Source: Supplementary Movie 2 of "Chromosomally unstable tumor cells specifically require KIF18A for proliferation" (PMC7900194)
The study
The authors use siRNA to knock down kinesin motor proteins that act in the mitotic spindle, in chromosomally unstable human tumor cell lines and in near-diploid lines, and compare cell proliferation, progress through mitosis and spindle organization. KIF18A is a kinesin-8 motor that suppresses microtubule growth in the spindle.

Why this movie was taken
It is part of the live imaging of spindle poles, to be compared with cells given control siRNA. The cells are MDA-MB-231, a chromosomally unstable human triple-negative breast cancer line, treated with KIF18A siRNA about 24 h before imaging. Single greyscale panel: the signal is siR-tubulin, a live dye for microtubules (brighter where they are denser); DNA and centrosomes are not labeled. Several cells share the field, some out of focus. One frame every 2 min; 412 frames, so about 13.7 h if none were left out. No clock or scale bar is seen in the first and last frames.

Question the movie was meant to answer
How are the spindle and its poles organized when a KIF18A-depleted cell enters mitosis, and does that organization change over time?

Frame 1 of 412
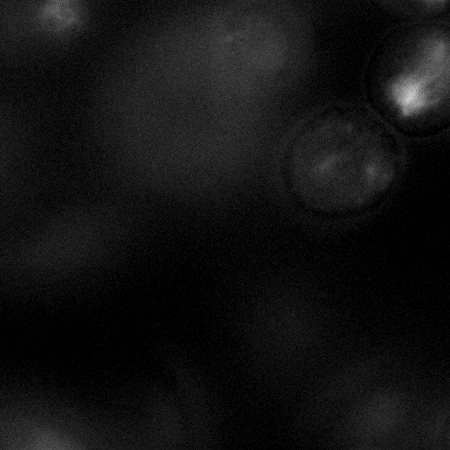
These MDA-MB-231 cells build a mitotic spindle when they divide: two centrosomes nucleate microtubules, motors and crosslinkers gather the minus ends into two poles, and plus ends capture kinetochores. KIF18A normally accumulates at the plus ends of kinetochore microtubules and damps their growth, which limits chromosome oscillations and helps chromosomes align. Chromosomally unstable lines are thought to have altered microtubule dynamics, so losing this brake may put abnormal force on their poles and centrosomes. The movie asks whether a cell without KIF18A can build two poles and keep them.

About a day after siRNA, the cells are in different states. One rounded cell at the field's edge holds much of its tubulin in a dense array that converges on a bright focus, which fits a mitotic spindle with one pole in view. Its dimmer round neighbor has two weak microtubule foci over diffuse tubulin. These could be separated centrosomal asters early in mitosis, or parts of a disordered or out-of-focus array; with DNA unlabeled, I can't stage it. Most other cells give only broad, faint haze because they lie outside the focal plane, including the one in the close-up, so no spindle can be judged there yet.

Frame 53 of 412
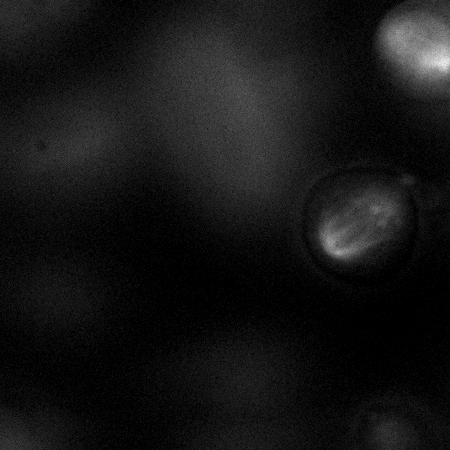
The dim round cell builds a two-poled spindle within minutes and still holds it. Its weak foci brighten by about 2 minutes, and by 4–6 minutes they are two dense poles joined by fibers, so its nuclear envelope was most likely breaking down as the movie began, which settles the earlier doubt. At about 104 minutes the cell is still round, with no anaphase separation or furrow. A control-siRNA cell with the same dye took about 90 minutes from spindle assembly to anaphase, so this cell is only just running late. Checkpoint activation, reported elsewhere when KIF18A is inhibited [PMC10824666], may be starting to hold it, though DNA isn't visible here.

The spindle lengthens by about 15% between 30 and 100 minutes. That fits kinetochore microtubules losing their growth brake, as KIF18A knockdown lengthens spindles in this line [PMC10896213], though tilt could contribute. Bundles that converged on one tight pole now end along a broader edge, while the opposite pole is diffuse with small foci. This may be early loosening of pole focus, but it isn't yet clear fragmentation. The brighter neighbor holds a long two-poled spindle with strongly bowed bundles at about 56–80 minutes, then turns so its poles can't be counted.

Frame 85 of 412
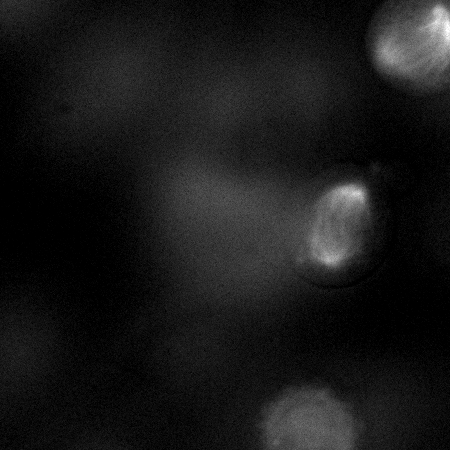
The central cell is still held in mitosis at about 168 minutes, nearly twice the time a control cell needed to reach anaphase, and its spindle keeps two poles while their focus fluctuates. The pole I suspected of loosening narrowed to a tight taper within about 10 minutes, so that broad edge was reversible or a matter of tilt, not the start of lasting fragmentation. The opposite pole then sharpened into a bright convergence of bundles, and both ends now look blunter around a barrel of curved fibers. Minus-end focusing, probably by dynein and NuMA, therefore still works, though varying load or tilt could explain the changing shape. The axis has also swung, perhaps because astral microtubules pull on the cortex.

The bright neighbor shows two clear poles again at about 126–136 minutes, so its two-poled spindle survived the turn that hid it. Its bundles now fan toward broader ends, but rotation could produce this. Neither cell shows anaphase, consistent with checkpoint delay; the taxane-based dye could contribute, although a control cell with the same dye divided. A third round cell has appeared with diffuse tubulin and no visible spindle, so its stage is uncertain.

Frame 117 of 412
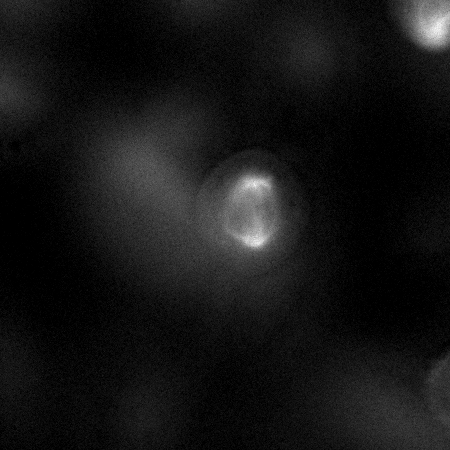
The central cell is still in mitosis at about 232 minutes, with two poles but neither anaphase separation nor a furrow, so the checkpoint probably remains unsatisfied. Its spindle is far from static: the axis swings well over to one side by about 200 minutes, then back. Dynein pulling on astral microtubules could do this, but a loosely attached round cell may also be rolling.

The spindle looks long and slender at about 190 minutes and short and rounded by 222 minutes. Tilt probably accounts for part of that shortening, so I wouldn't read it as collapse. Pole focus is now uneven: one pole gathers its bundles into a compact cap, while the other spreads into a flat, broad edge with a bright corner. Excess force from undamped kinetochore microtubules could be straining this pole, but similar broadening reversed earlier, and no separate third pole is visible.

The bright neighbor retains a dense array without visible anaphase, but is leaving the field, so its poles can't be counted. The third round cell still shows no spindle.

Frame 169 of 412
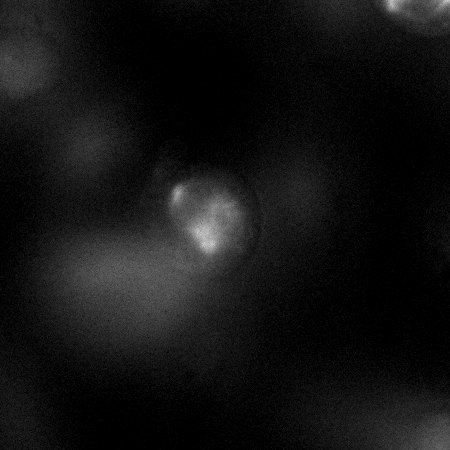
The central cell's spindle loses its two-poled order after about four and a half hours in mitosis, as one of its poles divides. It still joined two poles with curved bundles at about 266 minutes. From 268 to 276 minutes the bundles of one pole splay in two directions, and by 282–284 that end is a sharp lateral focus and a fainter one, both facing the dense opposite cap. The two parts then move apart and don't rejoin, unlike the earlier broadening. The fainter part sharpens into a small, separate focus by about 300 minutes, while the lateral one blurs into a broad lobe that briefly regains a convergence at 328. The pole I called strained has therefore probably split, leaving three poles, one of them often out of focus.

Undamped kinetochore microtubules may be pulling pole material or paired centrioles apart. Long arrest alone can also disengage centrioles and fragment centrosomes [PMC5474744], and extra centrosomes could have unclustered. With centrosomes unlabeled and the spindle rolling, I can't tell these apart.

The cell stays round without a furrow, so this isn't anaphase. The bright neighbor shows two separated foci, but is cut off by the field edge.

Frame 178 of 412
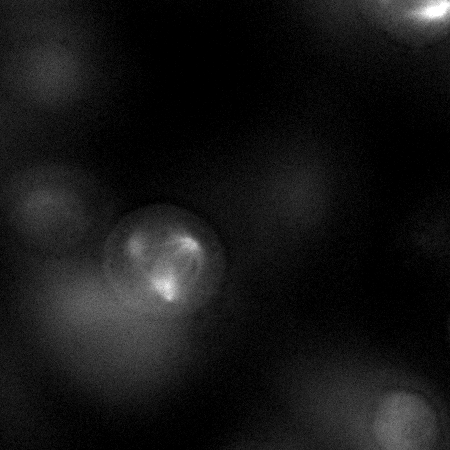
The central cell now plainly holds a spindle with three poles, and the diffuse lobe proves to be the third. From about 340 to 354 minutes its microtubules converge on three separate foci in a triangle, the third a sharp taper where the lobe had been. It sharpens within about 4 minutes as the cell shifts, and it lies where the lateral focus was seen at about 284 minutes, so this is a pole coming back into focus and not a new one. The two foci that came from the divided pole are now about as far from each other as each is from the dense pole, so the split is complete.

The poles are unequal: one gathers a broad, dense cap, joined by curved bundles to the taper, while the third is small and holds less tubulin. That would fit a split pole sharing out its centrioles or pericentriolar material unevenly, but unclustered extra centrosomes remain possible. Each focus still organizes microtubules and they don't merge, so clustering motors such as HSET, which hold disengaged centrioles together in other cells [PMC5474744], are probably not overcoming the forces separating them. The cell remains round without a furrow, nearly six hours in.

The bright neighbor's bundles curve between foci, but it is too cut off to count its poles.

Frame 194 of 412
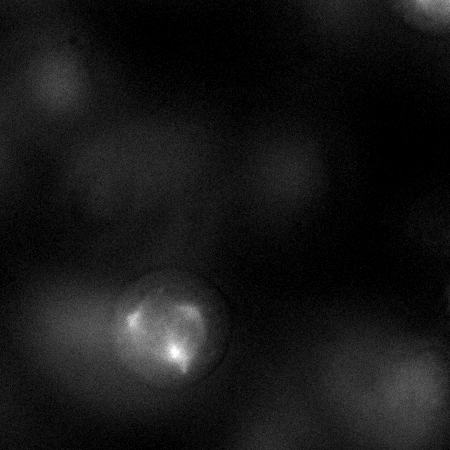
The cell keeps its three-poled spindle for another half hour, so the third pole is a lasting part of the array and not a brief view of a rolling one. At about 386 minutes the foci are about as far apart as at 354, so nothing has pulled them back together.

Their relative strengths shift. The small pole blurs around 364–370 minutes, when a straight band joins it to the dense pole, then returns as a sharp point and gains short fibers. Meanwhile the pole that was a sharp taper softens into a faint arc. Tilt and focus could explain much of this, so calling the poles unequal in strength was too firm. The dense pole now has a bright core with a tapered spur, which may be further loosening, but not yet a fourth pole.

If fibers from different poles share kinetochores, merotelic attachments are likely. The cell stays round without a furrow, almost six and a half hours in. The bright neighbor is too cut off to judge.

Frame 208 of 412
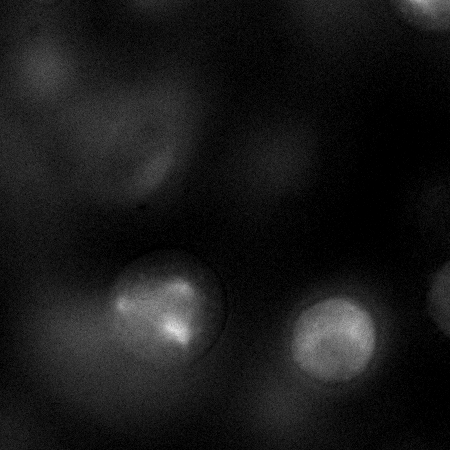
The arrested cell still holds three poles at about 414 minutes, nearly seven hours in, with neither a furrow nor anaphase separation. What changes is how tightly each pole gathers its microtubules. Around 396–404 minutes the dense pole spreads into a broad lobe while a straight band links the other two foci, and by 414 it has condensed into a thick, bright block. The spur I flagged as possible further loosening has therefore not become a fourth pole. Minus-end focusing probably still works locally, without drawing the three poles together, though rolling contributes to these shape changes.

A second round cell comes sharply into focus by about 400 minutes, probably by moving into the focal plane. Two weak tubulin patches flank its middle around 404–410 minutes, then tubulin curves around a darker round zone. That could be a nucleus with separated centrosomes before spindle assembly, or a chromosome mass excluding tubulin. With DNA unlabeled and no focused spindle, I can't yet say it is entering mitosis.

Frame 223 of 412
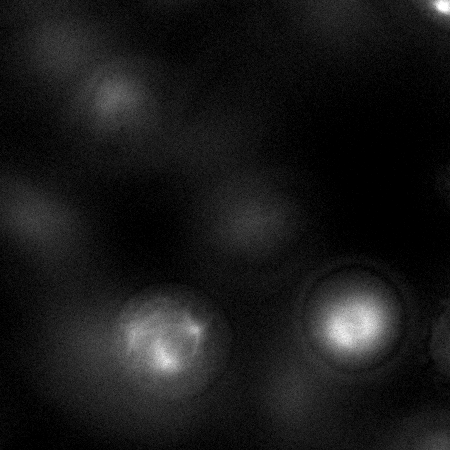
The second round cell is now entering mitosis, which settles the doubt about its dark zone: that was most likely a nucleus excluding tubulin. Its two weak patches sharpen into separate foci beside this zone at about 424–434 minutes, as expected when maturing centrosomes recruit γ-tubulin and nucleate more microtubules. By 440 minutes tubulin has gathered into a dense ring around a small dark center, and by 444 into a compact central mass. Nuclear envelope breakdown probably came between 434 and 440 minutes, letting microtubules reach the chromosomes. The cell has drifted out of focus, so its poles can't be counted yet.

The arrested cell keeps its three-part spindle, but one pole loses its point. By 444 minutes that pole is a broad, streaked edge, while another is sharp, with short astral fibers and a curved bundle toward the dense pole. This could be further loosening or only rolling. Without anaphase or a furrow, its checkpoint is probably still unsatisfied.

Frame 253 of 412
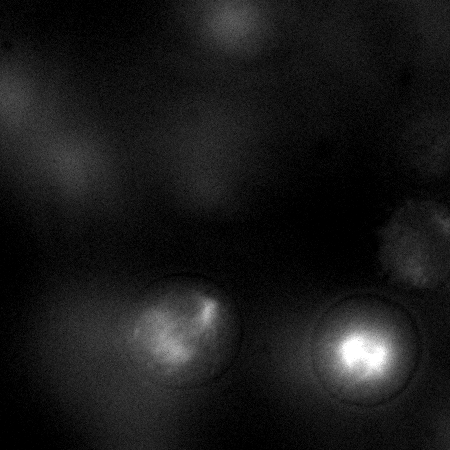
The second round cell is gathering its microtubules into a spindle about an hour after probable nuclear envelope breakdown. Its compact tubulin mass divides by about 460 minutes into a denser lobe and a weaker one, and from about 470 to 498 minutes a bright straight bundle bridges them, with a darker zone on each side. By 494–504 the lobes are about equally bright, though near saturation. This fits a two-poled array in which fibers run between the poles past chromosomes that probably exclude tubulin. The cell is still blurred, so a hidden extra pole can't be excluded, and the two lobes aren't evidence of anaphase.

In the arrested cell, the pole I saw as a broad edge is a distinct focus again at 454 minutes, so its loosening was temporary or due to rolling. By 484–494 minutes only two strong foci show, and at 504 one dense, streaked pole faces a diffuse lobe. Two poles may have coalesced, but the cell's turning could equally stack them or carry one out of focus, so I wouldn't call it rescued bipolarity. It remains round without a furrow, more than eight hours in.

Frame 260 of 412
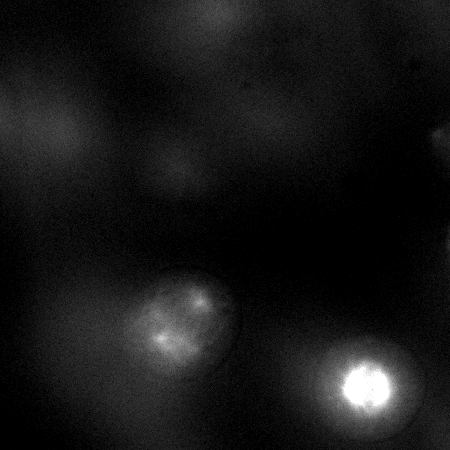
The second round cell is consolidating its spindle, about 80 minutes after probable nuclear envelope breakdown. Its two uneven lobes fill out into broad, similar halves by 516–518 minutes, with a narrow darker band between them. This strengthens the two-poled reading: chromosomes may be gathering between two half-spindles and excluding tubulin there. The halves stay close together and no furrow forms, so this isn't anaphase. The dense signal is saturated and focus is shifting, so pole sharpness and any real gain in microtubules can't be judged.

In the arrested cell, minus-end focusing is still active more than eight and a half hours in. Curved bundles join the poles at 508–514 minutes, and by 518 the diffuse lobe contains a sharp focus with a streaked band beside it, opposite a compact pole. A fainter lateral lobe persists, so a third pole may remain out of focus; I still can't tell coalescence from rolling. No furrow or anaphase separation appears here either.

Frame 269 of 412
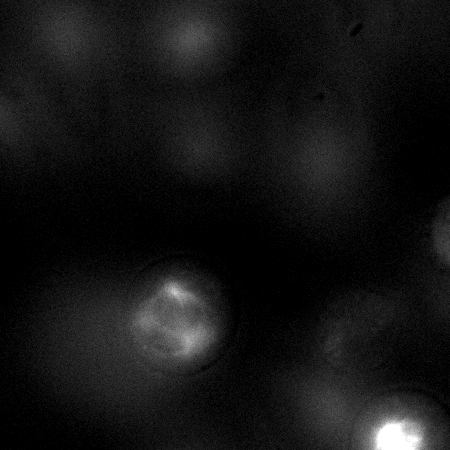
The arrested cell still has its three-part spindle almost nine hours in, so the apparent pairing of poles was probably the cell turning, not lasting coalescence. The faint lateral lobe I was unsure about sharpens into a focus by about 528–532 minutes, and at 536 curved bundles link three bright convergences around a darker center, where chromosomes may exclude tubulin. The poles remain unequal in shape: one is a compact focus with a short bar, another a broad, dense band, so some pole loosening may persist. Clustering forces still aren't merging them, and no furrow or anaphase separation appears.

The second cell's two even halves give way to a ring around a darker center at about 528 minutes, then to pointed, uneven lobes. This may be a tilted two-poled spindle, but my two-poled reading is weaker now; saturation and the field edge prevent a pole count.

A dim round cell without a visible spindle sweeps past within minutes, so it is probably detached and drifting.

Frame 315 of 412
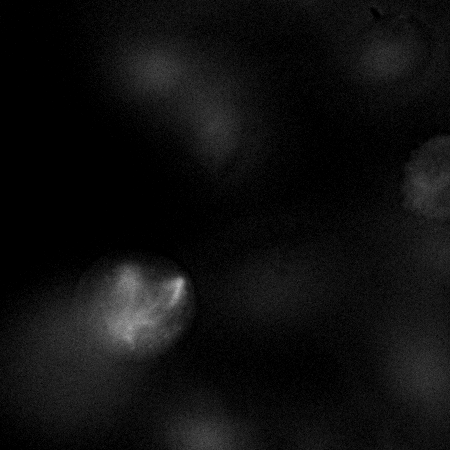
The arrested cell's spindle is becoming more splayed, with one pole carried out to the cortex almost ten and a half hours into mitosis. From about 546 to 562 minutes the array turns and that pole swings out close to the cell margin; by 582 it is a sharp taper there, linked by long bundles to a bright opposite focus. By 612 a third convergence is plain, so multipolarity persists. At 628 the cortical pole keeps a short, dense bar, but its bridge to the other two has faded and those poles look diffuse. Dynein pulling on astral microtubules, or overgrown kinetochore fibers pushing outward, could have carried it there. The faded bridge may mean lost connections or simply fibers tilting out of focus. There is still no furrow or concerted pole separation that would suggest anaphase.

The second mitotic cell shows bundles radiating from its dense array at about 538–558 minutes, perhaps astral fibers or several small poles, then leaves the field by 570, so its outcome is unknown. The round cell entering at the field's edge has diffuse tubulin and no clear spindle.

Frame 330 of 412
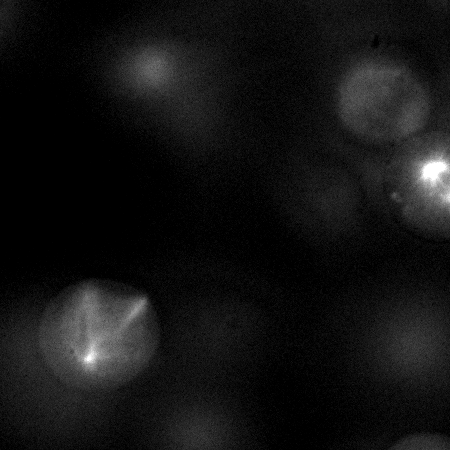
The arrested cell has gathered its three-poled spindle into a V, almost 11 hours into mitosis. By about 638 minutes the two diffuse poles sharpen again and bundles rejoin the cortical one, so the bridge I suspected of breaking had mostly tilted out of focus. By 644–652 minutes two poles lie near the cortex, each sending a straight bundle to a bright opposite focus, with little microtubule density directly between them. Minus-end focusing therefore still works at each pole, and the poles stay about equally far apart, which argues against anaphase.

At 658 minutes one arm of the V is faint and the cytoplasm looks relatively hazier. Microtubules may be losing order or depolymerizing late in the arrest, but that arm could also be leaving focus. Slippage isn't supported, as the cell stays round with a focused spindle.

A mitotic cell with a dense array radiating short fibers enters at the field's edge beside a dim round cell. Nothing links it to the earlier mitotic cell, which left across a different edge about 90 minutes before; saturation and the edge prevent a pole count.

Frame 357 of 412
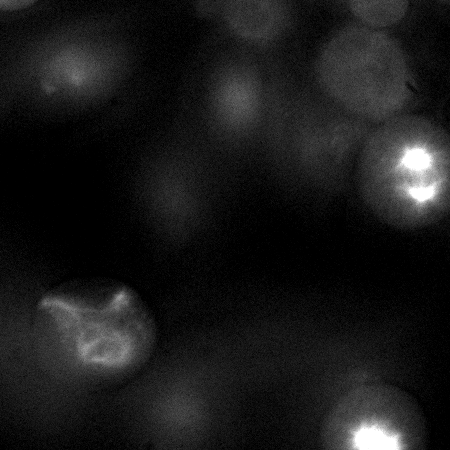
The arrested cell's microtubules are losing their focused spindle order almost 12 hours into mitosis. The faint arm of the V sharpens by about 676 minutes, so its fading was mostly tilt or focus, and all three poles are still joined by straight bundles at 684–694. Then, within about 18 minutes, the bright pole opposite the two cortical ones broadens and gives way to a mesh around a darker center, while the bundle from one cortical pole bends. Minus-end focusing may be failing there, with pole material fragmenting. Alternatively, microtubules may be wrapping a re-forming nucleus as cyclin B falls, so early slippage is now a real possibility. Rolling could also expose a ring of fibers around chromosomes. No furrow is visible.

The mitotic neighbor turns enough to show two broad, dense poles with a darker band between them, where chromosomes probably lie. It has no furrow, and saturation could hide split poles. Another mitotic cell has entered at the field edge. At about 690–698 minutes its dense array shows two bright halves across a dimmer band, which suggests two poles, but it then turns or sinks to a saturated mass and can't be counted.

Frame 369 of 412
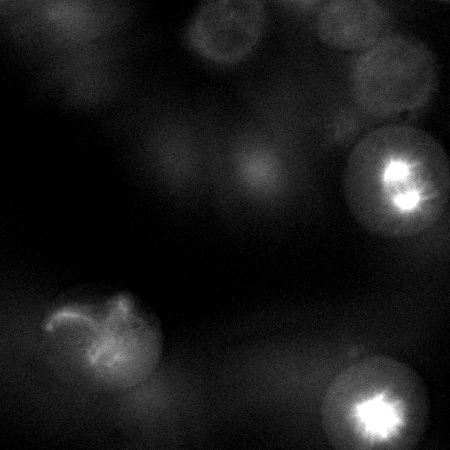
The arrested cell's spindle is becoming more disordered after 12 hours in mitosis. The mesh opposite the two cortical poles tightens into an angular loop around a darker center at about 716–720 minutes, then breaks into short, irregular bundles by 732–736. A re-forming nucleus should keep a steadier envelope of microtubules, so the loop's short life weakens my slippage reading, though tilt and focus contribute. One cortical pole's bundle has bowed from nearly straight into an arc along the cell margin, probably buckling as it grows against the cortex or losing tension at its inner end. Haze rises on the side holding the tangle, which could be released tubulin or defocused bundles. No furrow is visible.

The bipolar neighbor keeps its dense poles about equally far apart while its axis swings, so this isn't anaphase; fibers reaching toward the cortex are probably astral microtubules. The other dense array, now almost fully in view, has become star-like. Its two halves may be stacked along the viewing axis, but saturation hides its pole number.

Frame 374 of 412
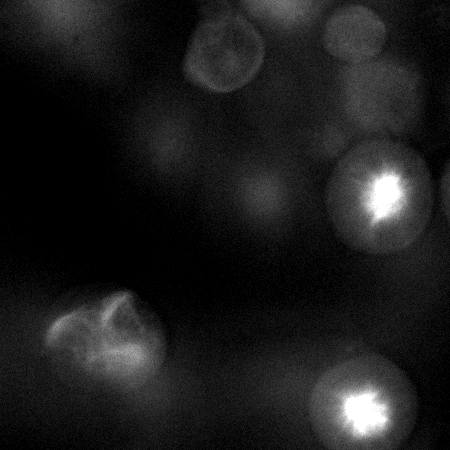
The arrested cell is rearranging its microtubules rather than simply losing them, nearly 12.5 hours into mitosis. By about 746 minutes the short irregular bundles have given way to a broad band, and one cortical pole, previously a small knob, sends a distinct bundle inward beside a dark pocket. The other pole's arc shortens to a thick patch at the cortex, with fainter curved fibers leading inward. Some ordering of bundles therefore persists, so last time's breakup wasn't steady disassembly. The dark pockets could be scattered chromosomes, or separate nuclei re-forming during slippage. Rolling could also have exposed them, and there is no furrow.

In the bipolar neighbor, the dark band between the poles fills within about 4 minutes, leaving one elongated mass with a tapered spur by 746. The spindle has probably tilted toward the viewing axis, stacking its poles; saturation means true collapse can't be excluded. Fibers still radiate from it, and nothing suggests anaphase. The star-like array is essentially unchanged.

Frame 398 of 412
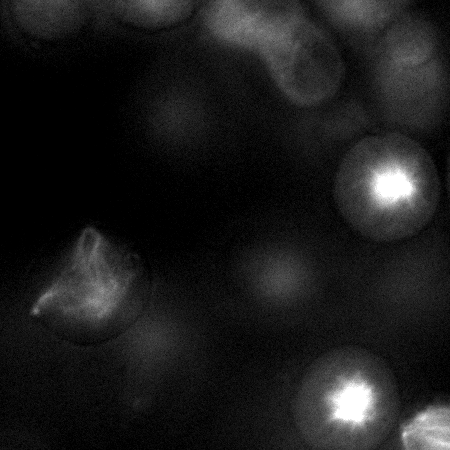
The arrested cell pulls its microtubules into a triangular array anchored at the cortex, just over 13 hours into mitosis. At about 750–758 minutes the bundle from one cortical pole sweeps in a wide, continuous arc to the third convergence, which sharpens briefly at 758. So these poles are still connected, by a bundle bent as if it had outgrown the space between them. The dark pockets fill with fibers by about 762–770 minutes, so they were probably not re-forming nuclei, and slippage loses support again. Both cortical poles then sharpen: by 794 one is a bright point at the margin, and bundles from the other enclose a narrow loop. Dynein may be holding these poles at the cortex, with the loop perhaps marking a pole whose minus ends have splayed. The third convergence has gone back to a diffuse mesh, so focusing is probably weakest there, though tilt may hide a pole. No furrow or anaphase separation appears.

In the mitotic neighbor, the dense mass stays compact and changes outline without separating into two poles for about 48 minutes. An end-on view remains possible, but collapse is now more plausible; saturation prevents a decision. The star-like array persists. A cell with thick microtubule bundles enters at the field edge, its stage unclear.

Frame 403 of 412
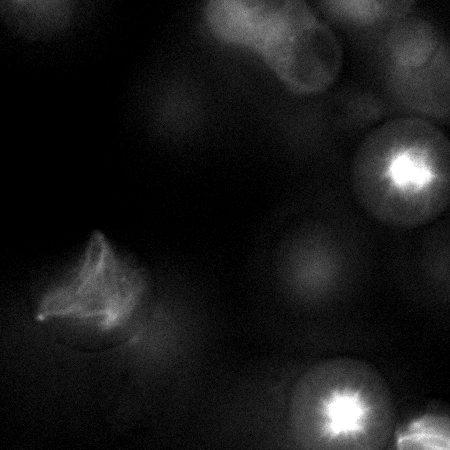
The arrested cell is refocusing its weakest pole, about 13.4 hours into the movie. The diffuse mesh condenses into a bright convergence by about 798-800 minutes, and at 802-804 a nearly straight bundle joins it to the sharp cortical pole. Minus-end focusing there was therefore not lost, and my reading of it as weakest was partly tilt or a passing state. The other cortical pole keeps its narrow loop, whose side continues inward as a longer bundle. That persistence fits a splayed pole with two separated minus-end groups, though centrosomes are unlabeled. All three poles stay apart, with no furrow or anaphase separation.

In the mitotic neighbor, the compact mass becomes two unequal, touching lobes from about 800 minutes, with fibers still radiating toward the cortex. This slightly favors a short or tilted two-poled spindle turning into view over collapse, but saturation hides the true poles. The lobes don't draw apart, so it isn't anaphase. The star-like array is essentially unchanged.

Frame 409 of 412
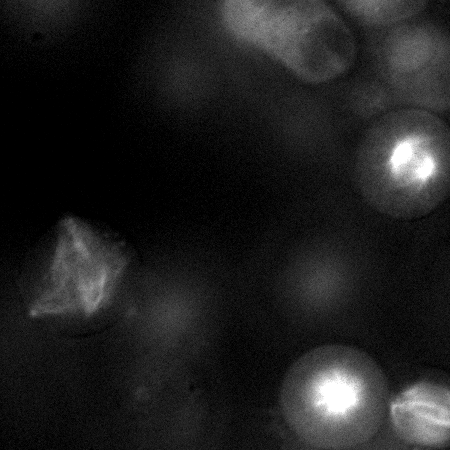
The arrested cell keeps its three-poled spindle about 13.6 hours into the movie, and local minus-end focusing continues. At the pole I read as splayed, the narrow loop opens over about 12 minutes into two bundles that diverge inward from a single tip, so evidence for two separated minus-end groups is weaker. The pole that had just refocused becomes a pointed V of two bundles, while the other cortical pole stays sharp. Small shifts in pole spacing could come from rolling, and no furrow or concerted separation appears.

In the mitotic neighbor, the touching lobes resolve by about 810 minutes into two dense poles around a dimmer gap, where chromosomes probably lie. That makes spindle collapse unlikely and favors a tilted two-poled spindle turning into view; the poles stay similarly spaced, so this isn't anaphase. The star-like array only blurs. The edge cell's thick bundles converge at its margin, perhaps at a cortical pole, but its stage remains unclear.

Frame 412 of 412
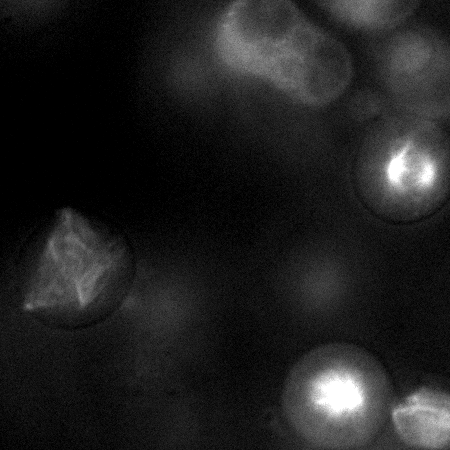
The arrested cell ends the movie at about 822 minutes (13.7 h) with its three-poled spindle intact and no furrow or anaphase separation, so it most likely never satisfied its checkpoint while watched. Over these 6 minutes the two-bundle V stays sharp and one cortical pole stays pointed. The other, where I suspected splaying, keeps a single tip, but its inner bundles now bend around a small mesh. Three-way focusing thus persists while the fibers between poles rearrange, though rolling contributes. This cell started with two poles and failed to keep them, as expected if undamped kinetochore microtubules strain poles; one cell, without a control here, can't prove that cause or exclude effects of long arrest or dye.

In the neighbor, two dense poles flank a clearer dim center and one extends a tapered spur, perhaps a splayed bundle. The slightly wider gap fits tilt better than anaphase. The elongated interphase-like cell shows two tubulin-poor zones, possibly two nuclei, but its history is unseen.

